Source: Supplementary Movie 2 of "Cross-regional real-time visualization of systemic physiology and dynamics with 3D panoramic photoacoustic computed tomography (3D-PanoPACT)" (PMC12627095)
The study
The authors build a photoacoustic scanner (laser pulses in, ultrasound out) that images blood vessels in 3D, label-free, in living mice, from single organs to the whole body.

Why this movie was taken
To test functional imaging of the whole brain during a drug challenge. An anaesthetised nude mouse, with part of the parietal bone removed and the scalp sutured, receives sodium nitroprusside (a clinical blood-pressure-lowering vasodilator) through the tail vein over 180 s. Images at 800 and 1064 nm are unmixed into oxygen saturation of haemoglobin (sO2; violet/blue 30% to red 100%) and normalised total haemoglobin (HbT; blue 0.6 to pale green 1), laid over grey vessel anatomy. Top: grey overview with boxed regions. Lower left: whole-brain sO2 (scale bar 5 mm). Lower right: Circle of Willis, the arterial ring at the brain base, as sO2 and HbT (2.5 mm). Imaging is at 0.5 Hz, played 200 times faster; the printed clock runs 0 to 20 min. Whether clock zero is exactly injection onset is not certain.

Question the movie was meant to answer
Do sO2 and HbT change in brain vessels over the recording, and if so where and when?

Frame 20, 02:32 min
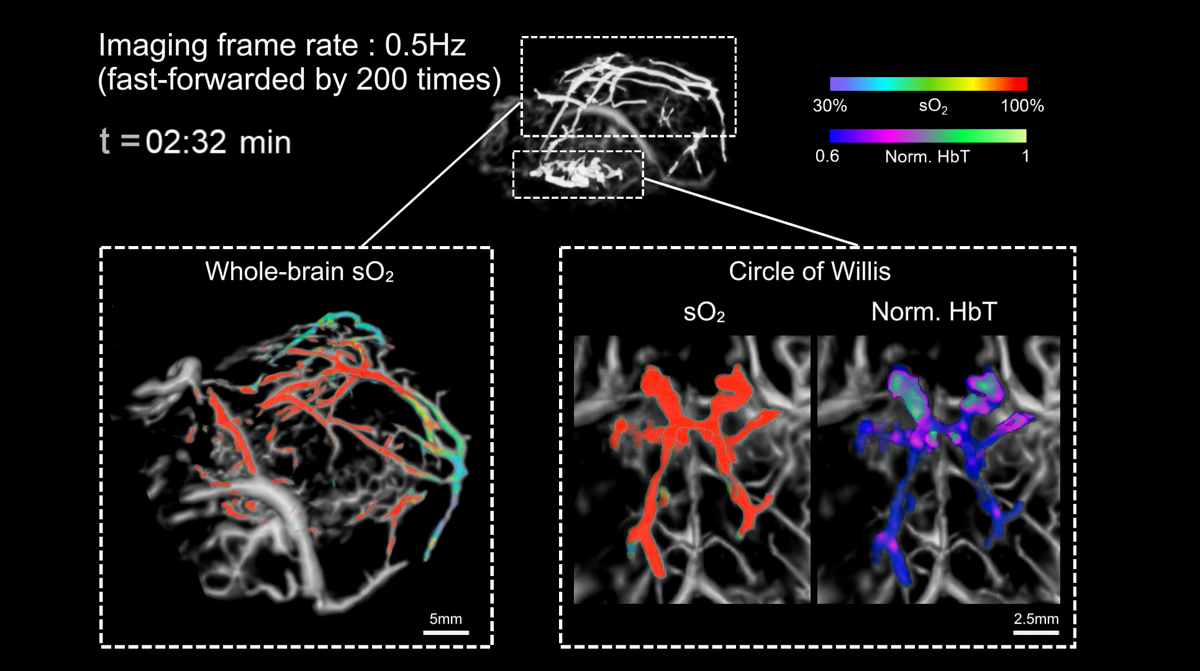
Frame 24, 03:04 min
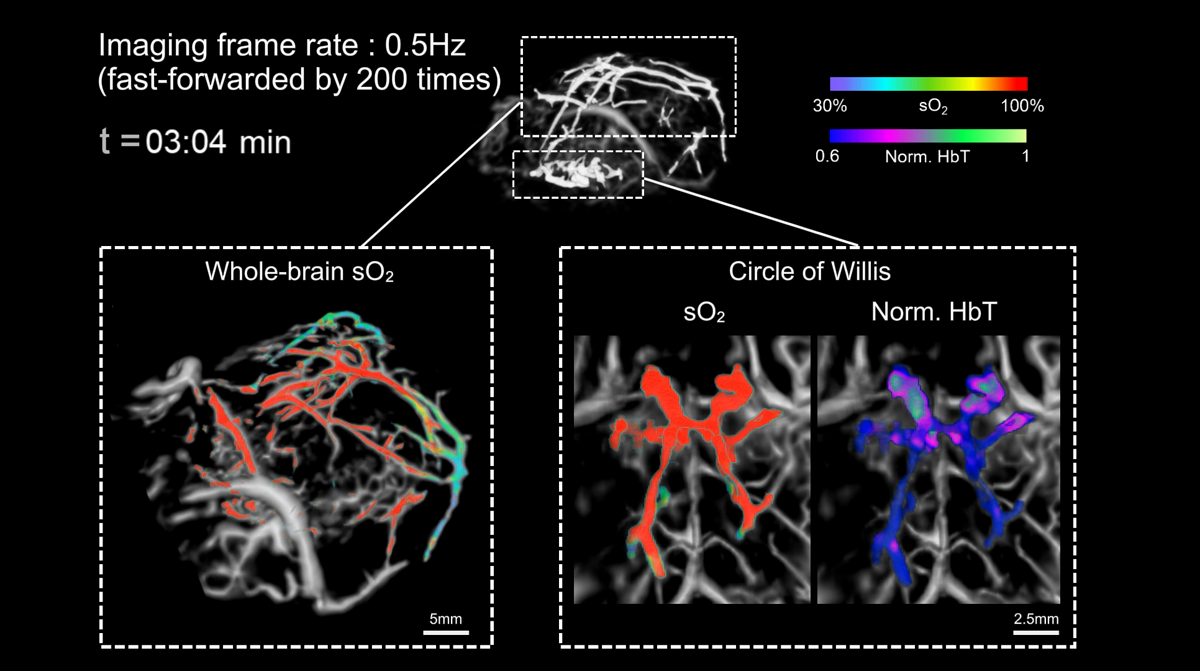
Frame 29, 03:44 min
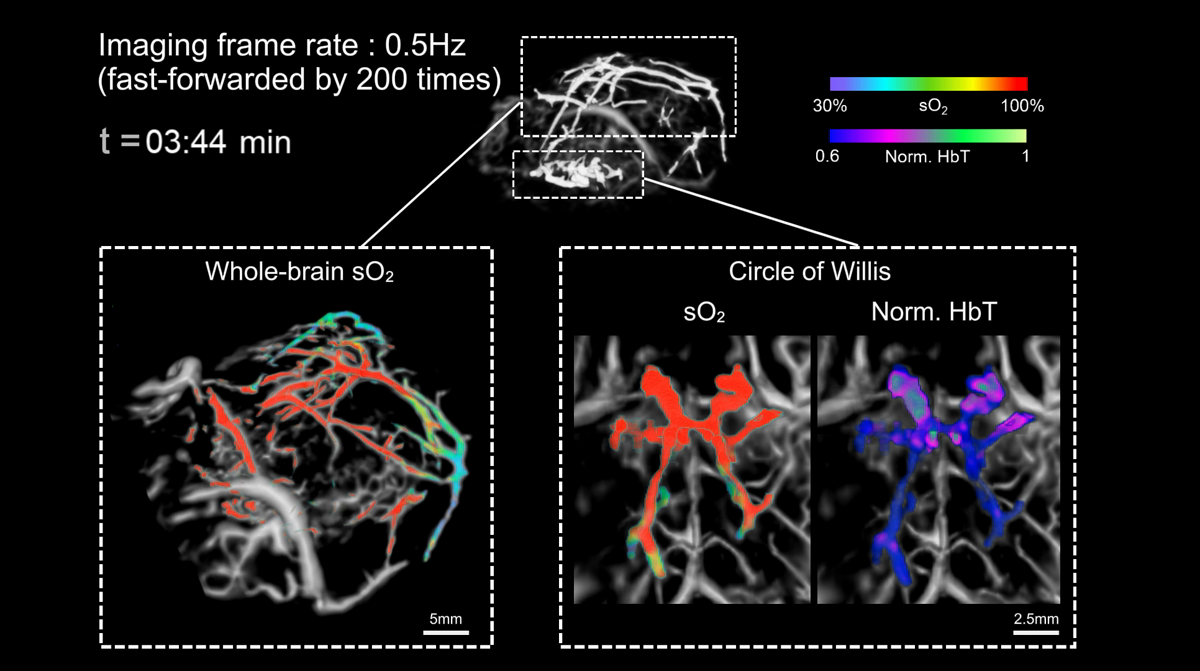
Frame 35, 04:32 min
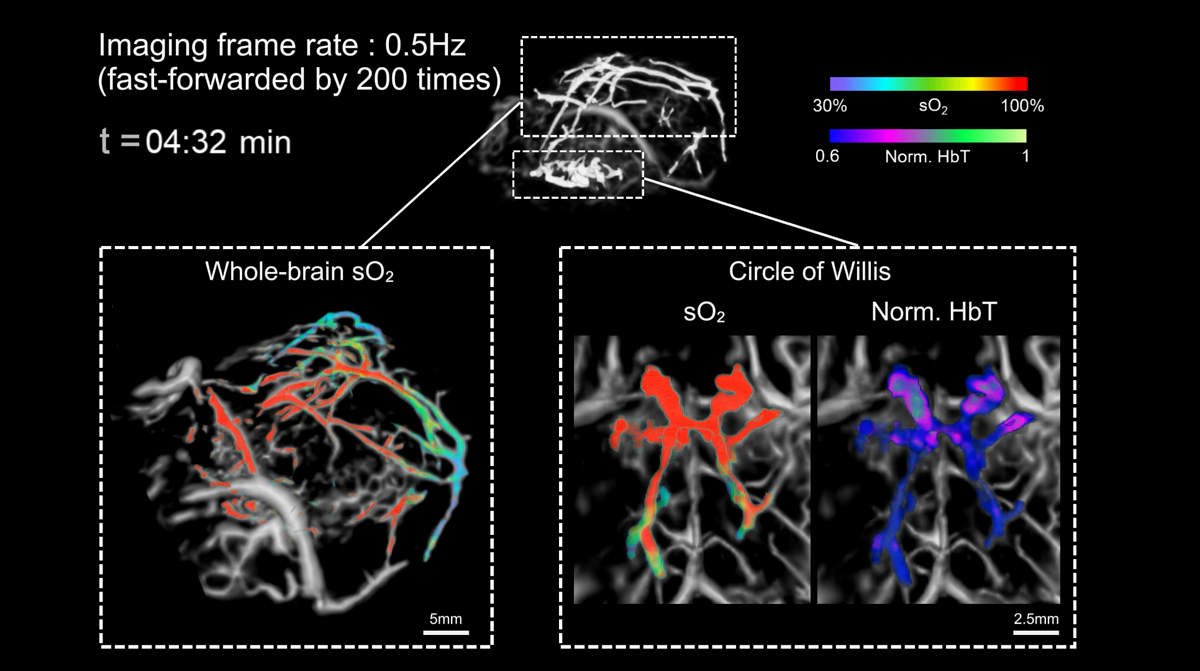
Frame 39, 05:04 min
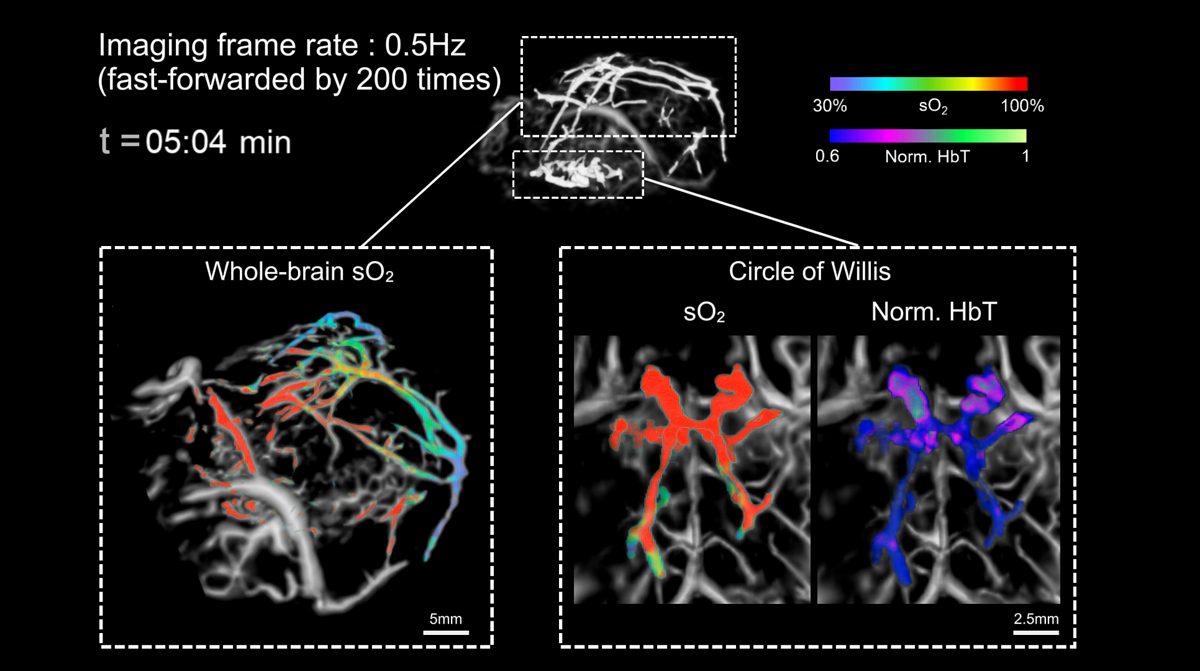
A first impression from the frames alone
Reversible oxygen dip in the Circle's long limbs, strongest at the far ends and absent from the centre. Seen: low readings appear in a side branch from about 02:30, spread to the far ends of both limbs, reach mid-range near 04:32, and clear by about 06:08. The centre and upper branches stay near 100%. The dip is over before the superficial minimum. Established: large arteries lose little oxygen, and poorer lung loading should lower connected arteries together unless the capped scale hides it. Inference: sluggish or reversing flow at a collateral link between inflow routes could let oxygen leave locally. Contamination by nearby veins is also possible. Two low spots were present at the edges from the start, but limb HbT stayed near the floor during recovery, so low signal alone does not explain the dip.

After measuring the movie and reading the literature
Brief oxygen dip in rear arteries under brain
In one mouse given a blood-pressure-lowering drug, oxygen readings fall for about two to three minutes in the rear limbs of the artery ring under the brain, which the paper already plots; the movie's suggestion that this ends before the brain's veins bottom out disagrees with the paper's own curves, because one movie panel runs late.

What could not be tested comes first: the movie is a rendered picture of one animal, so flow, uncapped voxel values and neighbouring veins are out of reach. The cause of the dip is untested.

The dip itself is seen. After nitroprusside, 10 of 11 regions drawn along the rear limbs of the Circle of Willis lose estimated oxygen saturation, five of them strongly: the core of the left side branch falls from 93 to 36 display units, the left end from 93 to 62, the right end from 90 to 58. The upper left limb, the centre and the upper anterior cerebral artery do not change. Nine of the ten are lowest at 274 s. Nine later windows of equal length give 4 to 99 changed pixels, against 1442 in the dip.

This is the paper's own result. Figure 4e plots the posterior communicating artery falling to about 77-80%, the middle cerebral artery to about 93%, and the anterior cerebral artery flat. The text suggests a balancing role for the Circle.

The first reader's added point, that the dip ends before the superficial minimum, does not hold against the paper's curves. There, veins and communicating artery dip together near 300 s. In the movie the whole-brain panel has 35 updates and the Circle panels 58, over one clock. Unstretched, its traces do not match the published veins (r=0.37 and 0.04); stretched by 59/36 they do (0.90 and 0.93), while the Circle trace matches unstretched (0.96). Two results prevent a firm account of the error: one vein is fitted slightly better by a delay of 130 s with a small stretch, and the panel's final level does not suit a simple cut at 12 min. That the panel runs late is supported; why is inferred.

Why do the limbs dip? Coincidence with the veins, venous-sized falls in the side branch, and resolution near vessel size favour mixing with deoxygenating neighbours. Against this, thinness does not explain it: at matched width, 0 of 429 upper-ring pixels dip, against 30-46% in the limbs, and core equals edge at the left end. Mixing would have to be regional. Real oxygen loss from slowed or reversing flow fits the regional pattern but has no direct support. Systemic desaturation is less likely given the flat anterior curve, although PMC9110749 reported a 38% arterial fall with this drug.

Verdict: a confirmed local dip in one mouse, already published, cause undetermined, with a misleading whole-brain clock.

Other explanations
1. True local oxygen fall in PCoA from slowed, balanced or reversing flow at the carotid-basilar link (about 35%). For: regional rather than width-dependent, both sides, core pixels included. Against: large arteries normally lose little oxygen in transit (established knowledge); no flow or pressure measured; the early-recovery argument is lost.
2. Systemic arterial desaturation hidden by the colour cap (about 12%). For: the same drug lowered cortical arterial sO2 by 38% in PMC9110749, whose authors suggest poorer lung gas exchange. Against: the Fig. 4e ACA curve stays near 100%, moving above as well as below it, so that curve is not clipped at 100%.
3. Other, including spectral colouring or depth compensation error (about 7%). For: deepest region imaged. Against: the upper ring does not change.
4. Noise or compression (about 1%). Against: 1442 pixels versus at most 99 in nine windows, and agreement with Fig. 4e.

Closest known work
PMC12627095 (source, opened): plots and discusses the same dip in the same vessel. Left over here: region counts, the edge/core and width comparison, and the movie's panel timing mismatch.
PMC9110749 (opened): photoacoustic microscopy of mouse cortex after the same drug; pressure 80 to 30 mmHg, arterial sO2 decrease 38%, venous 65%, within 2.5 min. Same: transient deoxygenation after nitroprusside. Differs: cortical vessels only, major arteries and veins, no Circle of Willis.
Searches on the Circle, PCoA flow reversal, nitroprusside hypoxaemia and arterial oxygen gradients gave no closer paper; the others were seen as titles and openings only.

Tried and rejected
Edge-only dip: rejected. Noise: rejected. Small-vessel mixing by width alone: tested and not supported, so my probability for mixing was lowered. Playback: a pure 1.64 stretch fits the transverse sinus best, but the caudal rhinal vein is fitted slightly better by a 1.16 stretch with a 130 s delay; and the movie's sinus ends at its starting level (43.5 against 44.9), whereas the published curve near 730 s is above its start, which speaks against the panel simply covering the first 12 min. So the panel is late, but how is not settled. Figure points were read by eye. Limb HbT abandoned; first HbT attempt failed through wrong coordinates. Movies 3 and 4 offered no control.

